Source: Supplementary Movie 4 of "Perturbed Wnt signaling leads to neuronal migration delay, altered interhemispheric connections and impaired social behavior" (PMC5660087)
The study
The authors introduce plasmids into precursors of layer 2/3 pyramidal neurons of the rat somatosensory cortex by in utero electroporation at embryonic day 18, then study what canonical Wnt signalling does in these neurons as they travel along radial glia.

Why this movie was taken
To follow the shape of single cells during migration. Two dnTCF4-electroporated neurons are shown side by side in the cortical plate, in 300 µm acute coronal slices at postnatal day 1. dnTCF4 is a dominant-negative transcription factor that represses canonical Wnt target genes; its plasmid also carries GFP, so the greyscale signal is presumably GFP filling the cells. Arrowheads refer to the leading process of the followed cell. Confocal time-lapse, one image per 10 min according to the methods; the clock (hr:min) in the left panel runs from 00:00 to 09:00. Scale bar 20 µm. Slice orientation is not labelled. The bar chart at right is a static summary, not footage. Whether control cells appear elsewhere in the file is unsure.

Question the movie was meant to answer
How does the leading process of dnTCF4 neurons behave over time in the cortical plate?

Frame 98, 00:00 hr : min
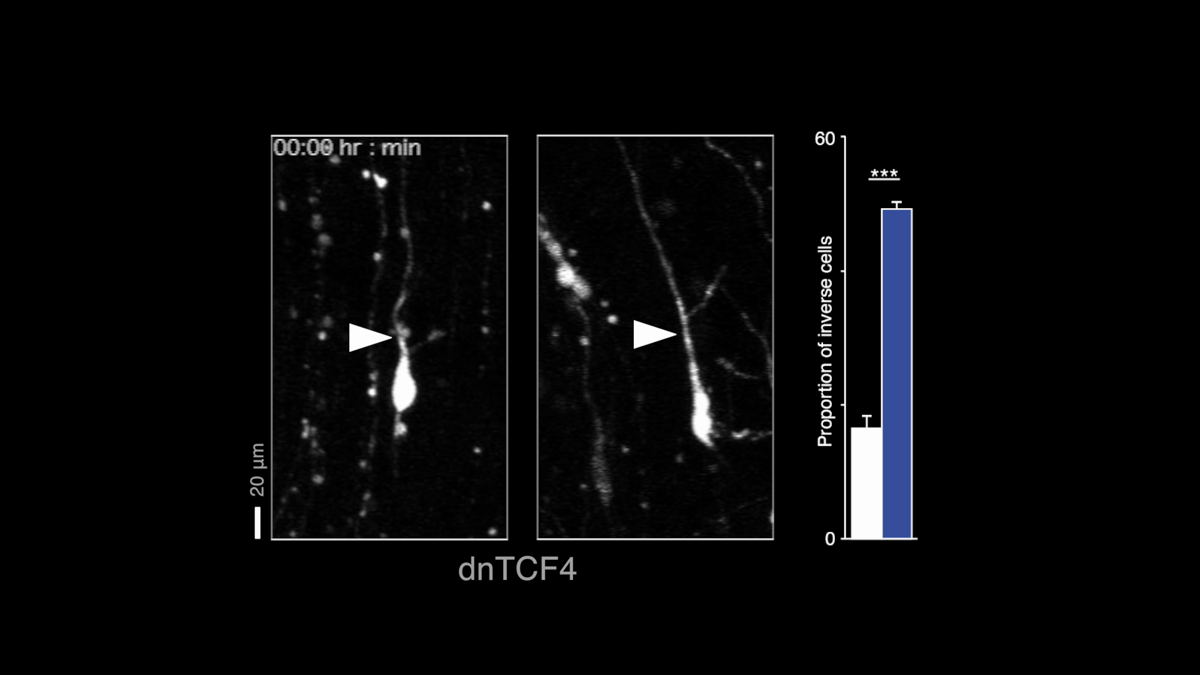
Each followed cell is a young layer 2/3 pyramidal neuron with the bipolar form of radial migration. Normally the leading process extends along a radial glial fibre toward the pia, adhesion and cytoskeletal forces draw the nucleus and soma up behind it in steps, and a thin trailing process, often the future axon, is left behind. Canonical Wnt signalling feeds into this through β-catenin and TCF, which switch on target genes. dnTCF4 represses those genes, so the movie asks whether a neuron without that output can keep a stable, correctly directed leading process.

At the start both neurons are still polarised. GFP, presumably filling the cytoplasm, shows an elongated soma tapering into one dominant process that runs out of view, probably toward the pia, though orientation is unlabelled. The left neuron's leading process bends just above the soma and carries a faint side branch there, with a short, beaded trailing process at the opposite pole. The right neuron's is straighter, with an apparent side branch farther along; the neurite beside its soma may belong to another cell. Branching alone does not show a defect. The static chart's "inverse cells" suggests reversed polarity is the outcome to watch for, but neither cell shows it yet.

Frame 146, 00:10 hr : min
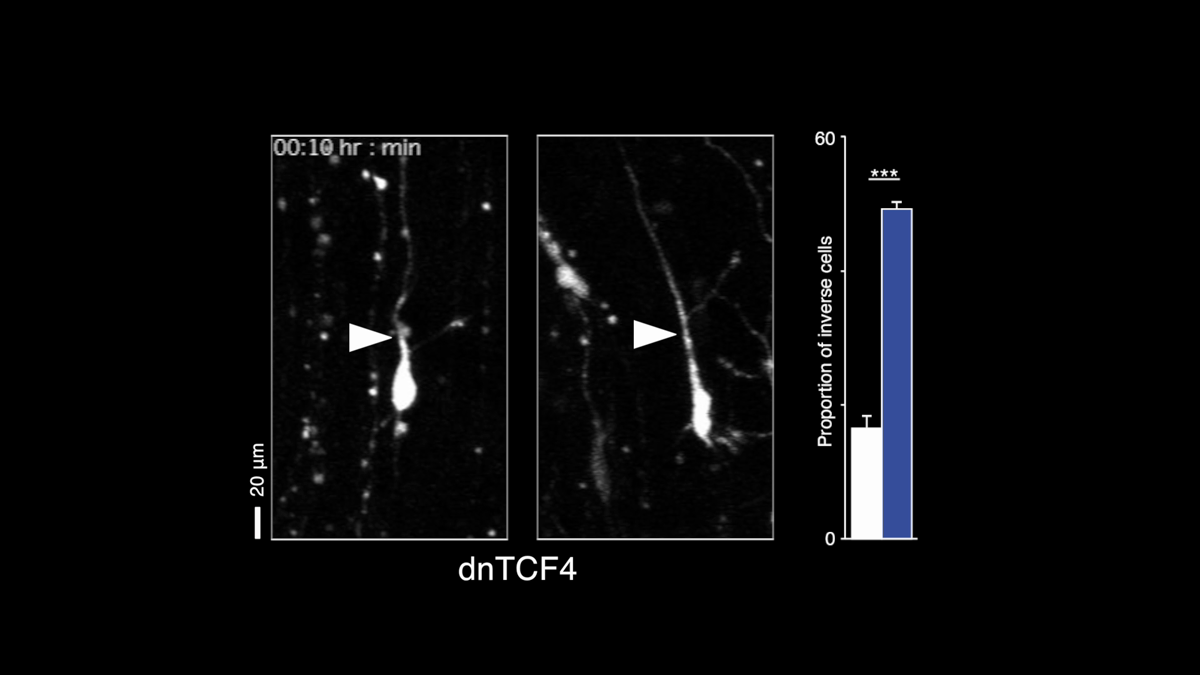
Both neurons are exploring with side branches while their somata and main leading processes hold position. In this single 10-minute step, the left cell's faint branch lengthens by roughly 15 µm, with a bright swelling at its thin shaft's tip that is probably a growth cone. The right cell's branch gains about 10 µm and also ends in a small bright tip. Extension above 1 µm/min suggests actin-driven advance of the tip with microtubules following, though neither is labelled.

Both cells are also active at the opposite pole. The left soma puts out a short, faint stub from its base toward a beaded neurite that runs past it, and the right soma puts out fine protrusions at its base. The neurite beside the right soma now ends in a splayed tip, which could be another cell's growth cone arriving or this neuron's own process.

Neither cell has inverted, and a still soma is not evidence of arrest, because nuclear movement is normally intermittent. Without a control, this branch activity cannot yet be attributed to dnTCF4.

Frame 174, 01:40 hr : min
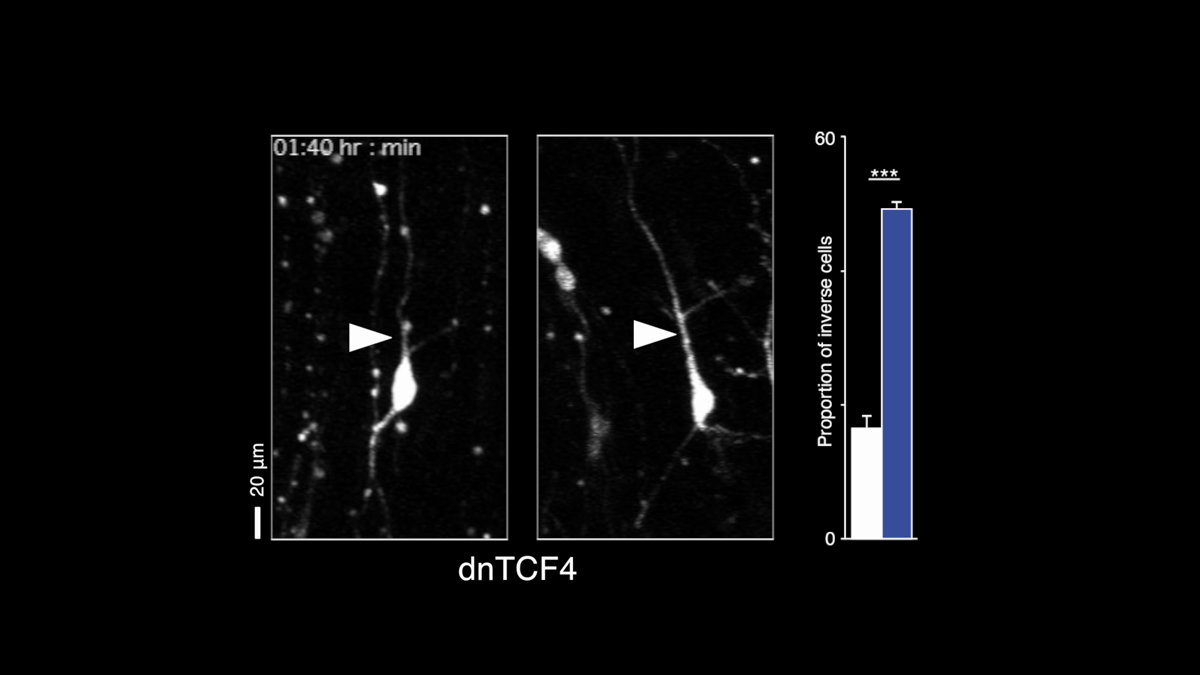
The left neuron is shifting its growth investment from its original leading process to the opposite pole, which looks like the opening of an inversion. The basal stub meets the beaded neurite beside the cell by about 00:20 and becomes a smooth, continuous process by 00:40 to 00:50. Its tip then advances at about 1 µm/min, swollen like a growth cone from 01:00 to 01:30, until the process spans some 80 µm. Its first 50 µm thickens and the soma now tapers into it. Meanwhile the leading process thins just above the soma, and the side branch nearly vanishes at 00:40 to 00:50 before regrowing. Probably cytoplasm, membrane and microtubules are being redistributed, though only GFP is visible. The soma has not moved toward the new process.

The right neuron keeps its leading process and follows it: its cell body advances about 10 µm by 01:30, the wide part moving from the base toward the leading side, as when a nucleus moves up. A thin neurite about 70 µm long now runs away from the base of its soma, gaining most of its length by 01:10. The splayed tip noted earlier passed beneath the soma along the same line, favouring another cell's axon.

Weak Wnt output failing to hold one dominant process fits the left cell, but without a control remains a guess.

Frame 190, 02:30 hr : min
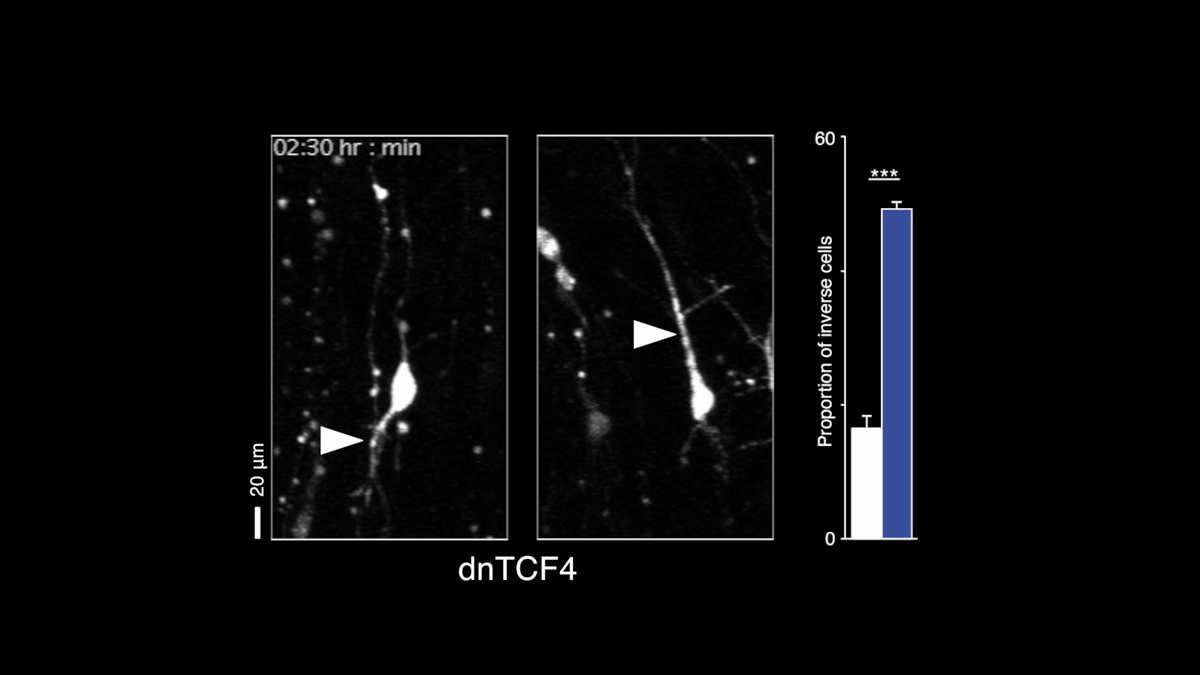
The left neuron is consolidating its reversal: the basal process now acts as its leading process. This process no longer clearly lengthens, but by 02:20 to 02:30 its first 50 µm is thicker, bears fine side protrusions and ends in a fork with a small tuft, probably an exploratory growth cone. A beaded neurite runs against its bend and may add some of the apparent width. The original leading process persists as a thin strand and its side branch comes and goes, so the cell is downgrading that process rather than withdrawing it. The authors mark both processes from 01:50, then only the basal one. The soma stays put, so polarity is changing before any reversed movement of the cell body.

The right neuron keeps its original polarity, with its side branch brighter and spiky at the tip and the base of its soma drawing up a little further toward the leading side. The thin basal neurite shrinks from about 70 to 25 µm, leaving a stump at the soma, while fainter strands come and go beside it. Attachment of the stump suggests it may be this neuron's own unstable process. The neurite that passed beneath the soma withdraws over the same steps, however, so ownership remains open.

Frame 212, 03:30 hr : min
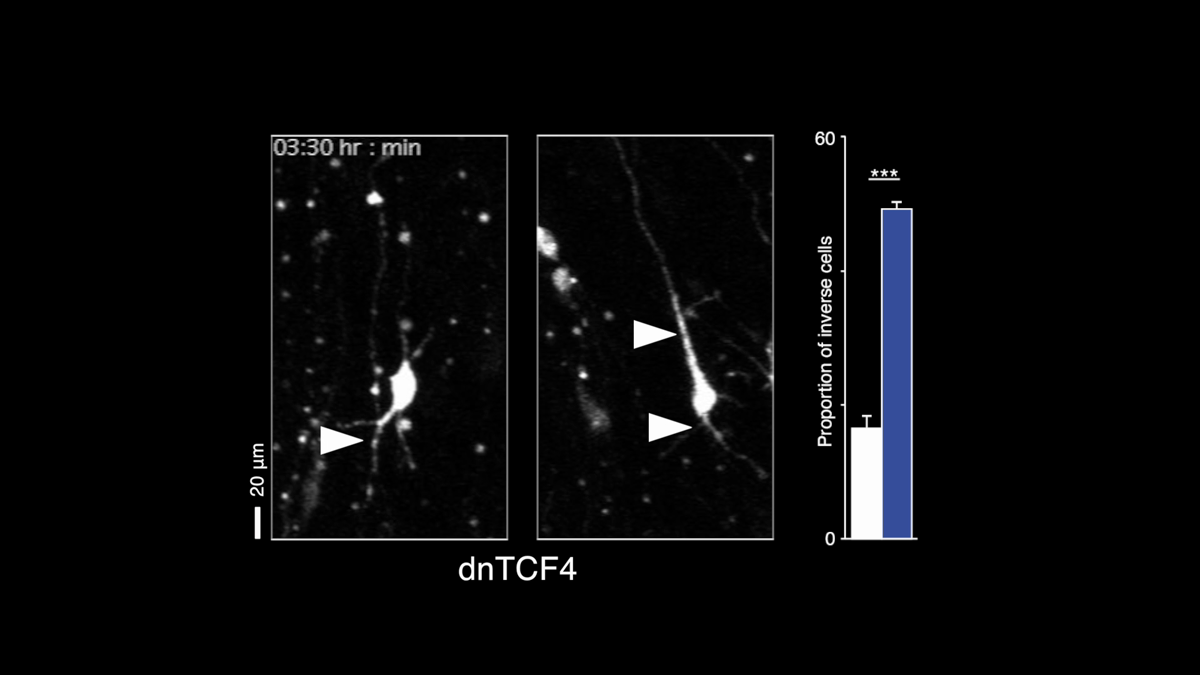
The right neuron is now starting what the left one did hours earlier: it is building a process from the pole opposite its leading process. The old basal stump is almost gone by 02:40 to 02:50. A separate protrusion beside it, only about 15 to 18 µm long until 03:10, then extends to about 50 µm by 03:30 at 1 to 2 µm/min, and a fainter branch regrows along the stump's line. Growth continuous with the soma supports both being the cell's own. The original leading process stays thick near the soma but dims farther out, and its side branch shortens, so both poles now compete. The authors mark both.

In the left neuron, the new leading process thickens near the soma and forks. A branch sprouts from its bend at about 02:40 to 02:50 and grows about 40 µm sideways toward a hazy neighbouring cell, while the distal stretch thins. The old leading process fades further, though a short branch has sprouted near its base. Neither soma has moved appreciably. Both cells probably redistribute cytoskeleton and membrane between poles.

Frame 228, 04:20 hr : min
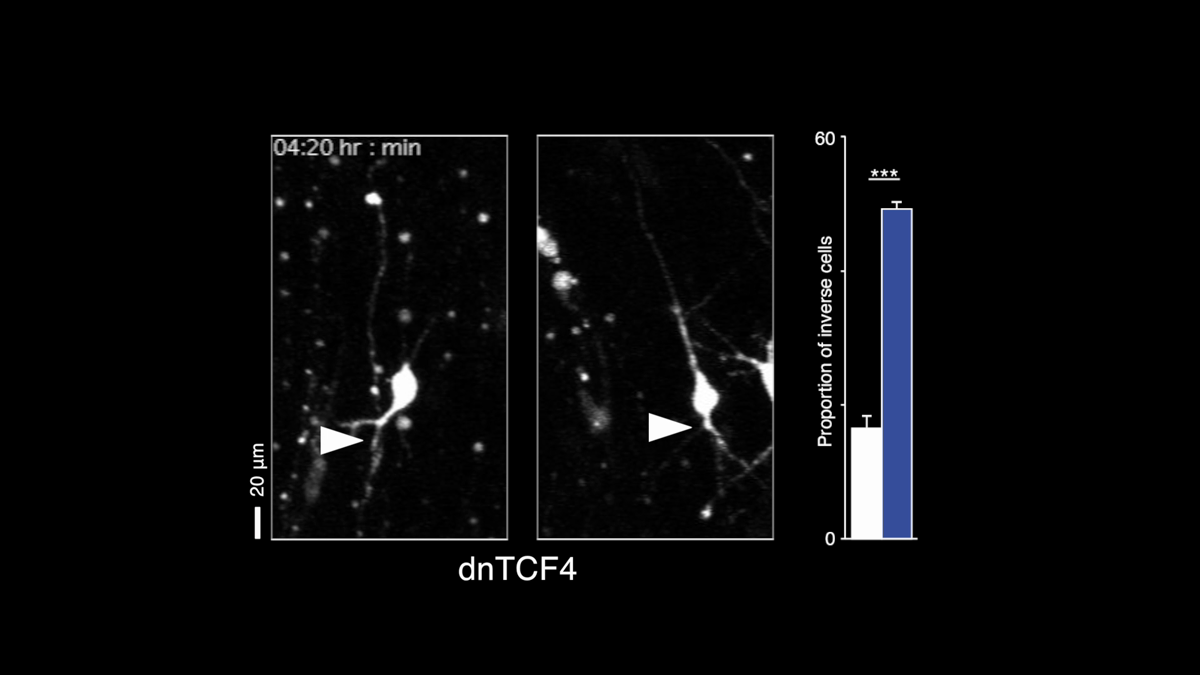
The right neuron is now tipping its polarity toward the new basal process. By 04:20 that process has thickened over its first 25 µm or so while its overall reach stays near 50 µm, so it is being consolidated rather than elongated. The original leading process narrows and dims, especially beyond the side-branch point, mostly in the last step. The authors now mark only the basal process. Cytoplasm and microtubules are probably being reallocated to the favoured pole, though some dimming could be the process leaving focus.

A bright, bulbous tip trailing a thin shaft advances past this process at over 2 µm/min. It probably belongs to another cell's growing axon, so not every neurite below the soma is the neuron's own. A neighbouring branched neuron also comes into view.

The left neuron stays reversed: its basal process and sideways fork thicken near the bend, and its old leading process is barely detectable. Neither soma has moved, so polarity is still reversing ahead of any translocation.

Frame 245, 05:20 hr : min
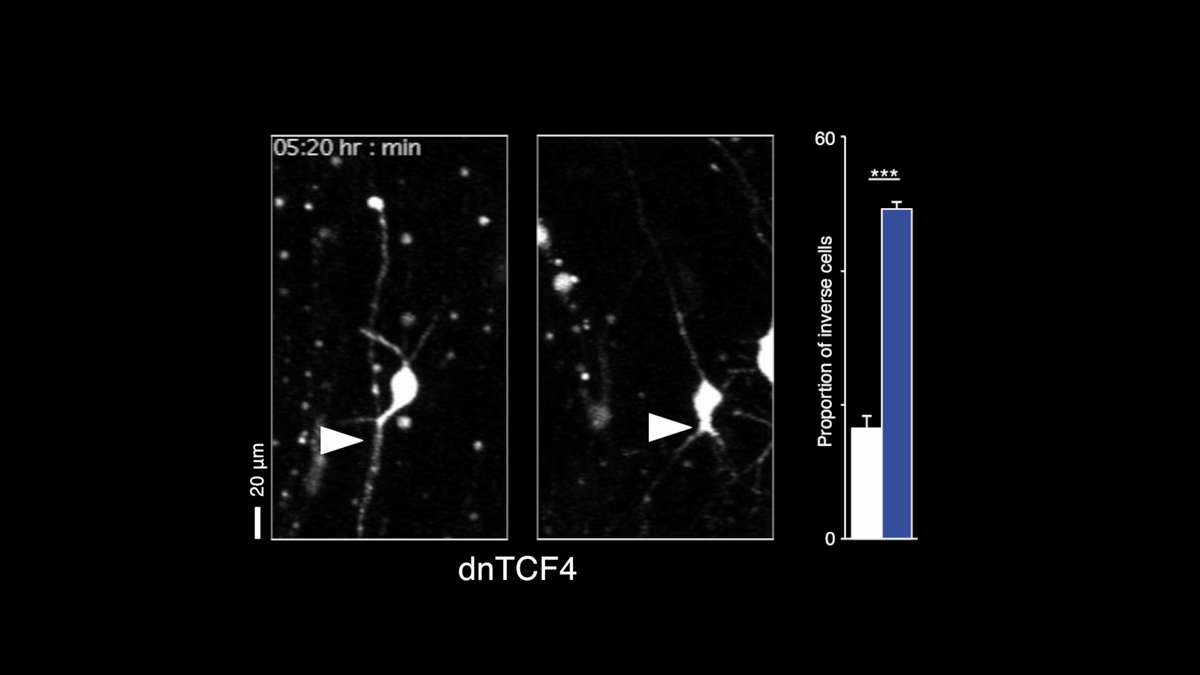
The right neuron is now committing to its inverted polarity, and its soma may be preparing to follow. The root of its basal process widens into a bulge continuous with the soma, clearest by 05:10 to 05:20, from which two thin arms diverge, the fainter now reaching about 55 µm. Meanwhile the original leading process thins steadily and its side branch is lost by about 04:50. In migrating neurons, a dilation ahead of the nucleus often holds the centrosome and Golgi before nuclear translocation. This bulge could be one, but only the cell's outline is visible, and the soma has barely moved.

The left neuron extends its basal process out of view while its sideways fork fades, so growth is being focused into one main shaft. Yet from about 04:50 the opposite pole sprouts a new branch, reaching roughly 30 µm and thickening by 05:20. Reversal has therefore not silenced the old pole: probably dominance between the poles remains weak, as reduced Wnt output might predict.

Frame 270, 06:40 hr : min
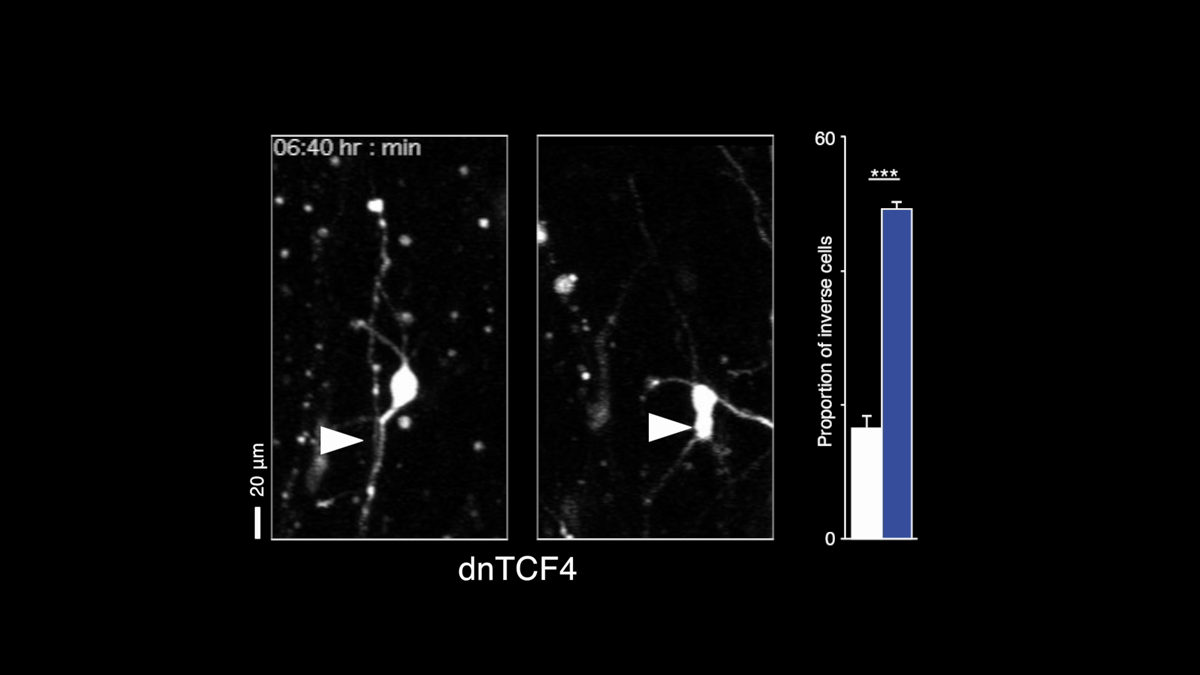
The right neuron is moving cell body material into its basal pole, as if the soma itself were starting to invert. The bulge widens steadily, most by 06:10, until it and the soma form one thick column, with the waist between them largely lost. The nucleus may be squeezing in, but GFP cannot show it, and the column's far end has barely moved, so translocation is not complete. One basal arm holds at about 50 µm, the other fades, and the old leading process dims further. A neurite reaches the soma's far shoulder by about 05:40 and thickens, then a tip emerges opposite by 06:10 and extends about 30 µm. This looks like another cell's axon crossing over, although two new branches remain possible. A neighbouring soma moves about 20 µm along the original leading direction, so this slice supports migration.

The left neuron stays reversed and stationary, but its old pole remains active. The opposite-pole branch reaches out with a growth cone at 05:30 to 05:40, thins at 06:10 to 06:30, and by 06:40 carries a swollen tip again past the beaded neurite. The basal process explores too, with a distal side branch extending about 30 µm by 06:40.

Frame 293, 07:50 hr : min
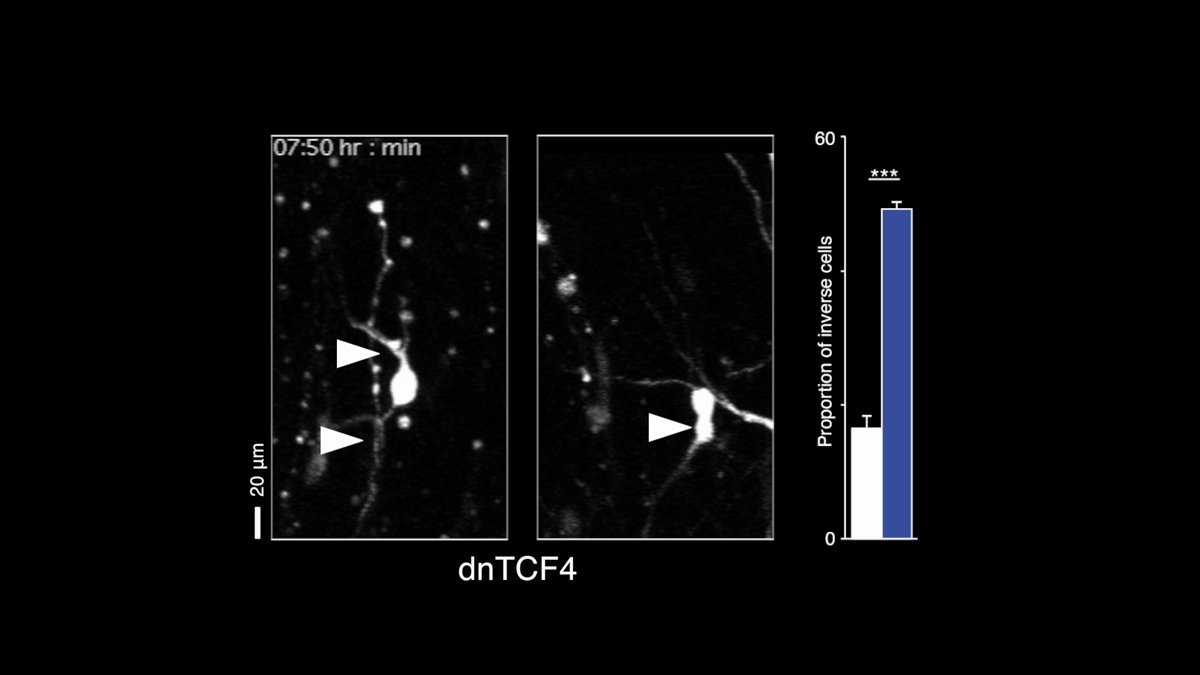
The left neuron is swapping polarity a second time, reinvesting in its original pole. The opposite-pole branch loses its swollen tip by about 07:00 and continues as a thin strand gaining some 20 µm. Its proximal shaft then thickens, and by 07:50 it meets a small side branch at a broad, bright junction near the soma. The basal process makes one more excursion, its distal side branch reaching some 60 µm by 07:00, but that branch collapses by 07:40, and the process's neck narrows steadily to a faint link at 07:50. The authors now mark both processes. The reversal was therefore not final; probably cytoplasm and microtubules are shifting between poles that neither wins. The soma stays put, so this unstable polarity produces no net migration.

The right neuron stays inverted. Its favoured basal arm thickens and extends from about 50 to over 60 µm, while its old leading process is only a faint strand. The column of cell body has hardly advanced. The crossing neurite's tip runs on at 1 to 2 µm/min in a nearly continuous line past the soma, which favours another cell's axon. A second thin branch rises beside the old leading process, from about 25 µm at 07:00 to 65 µm at 07:50. It arises where the crossing neurite meets the soma, so it probably belongs to that neurite rather than marking recovery of the old pole.

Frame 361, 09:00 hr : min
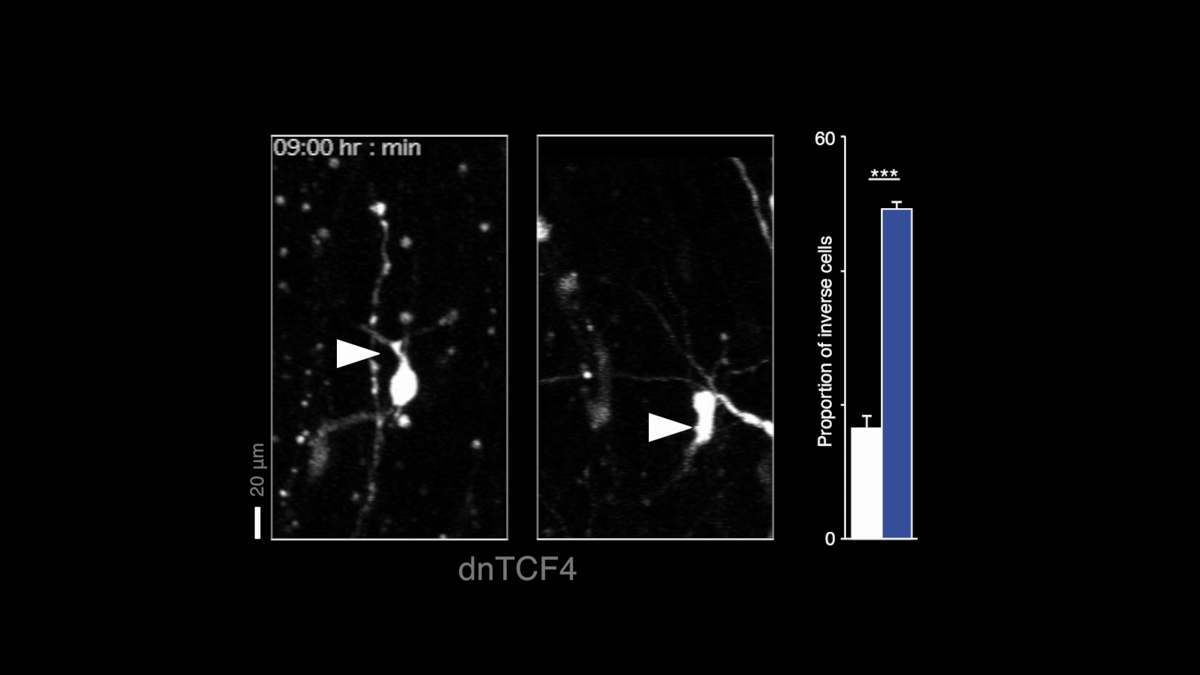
The left neuron completes its second polarity switch: the basal process loses its connection to the soma and the original pole leads again. The basal neck is down to a trace by 08:00, and the authors mark only the original pole. A strand still runs below the old bend, but it is continuous with the beaded neurite that passed here from the start, so it may be that neurite rather than a remnant. The original pole is unsettled too: its thick branch shortens and dims, while from about 08:50 a faint branch with a swollen tip appears about 40 µm away on the other side, probably a new exploratory process. Where this cell's sideways fork had faded, a link to the hazy neighbouring cell body now strengthens, thickest at the neighbour's end, so this later link is probably the neighbour's own process.

The right neuron stays inverted, but its basal arm dims markedly after 08:20, by retraction or loss of focus. Its old leading process does not recover: its visible end draws back some 25 to 30 µm by 08:30. The clearer strand beside it lines up with the neurite crossing the soma's shoulder, so it is probably a branch of that neurite.

Neither soma has made net progress over nine hours. The chart shows roughly 16% versus 49% inverse cells, presumably control and dnTCF4, supporting a role for Wnt output in stabilising leading-process polarity.

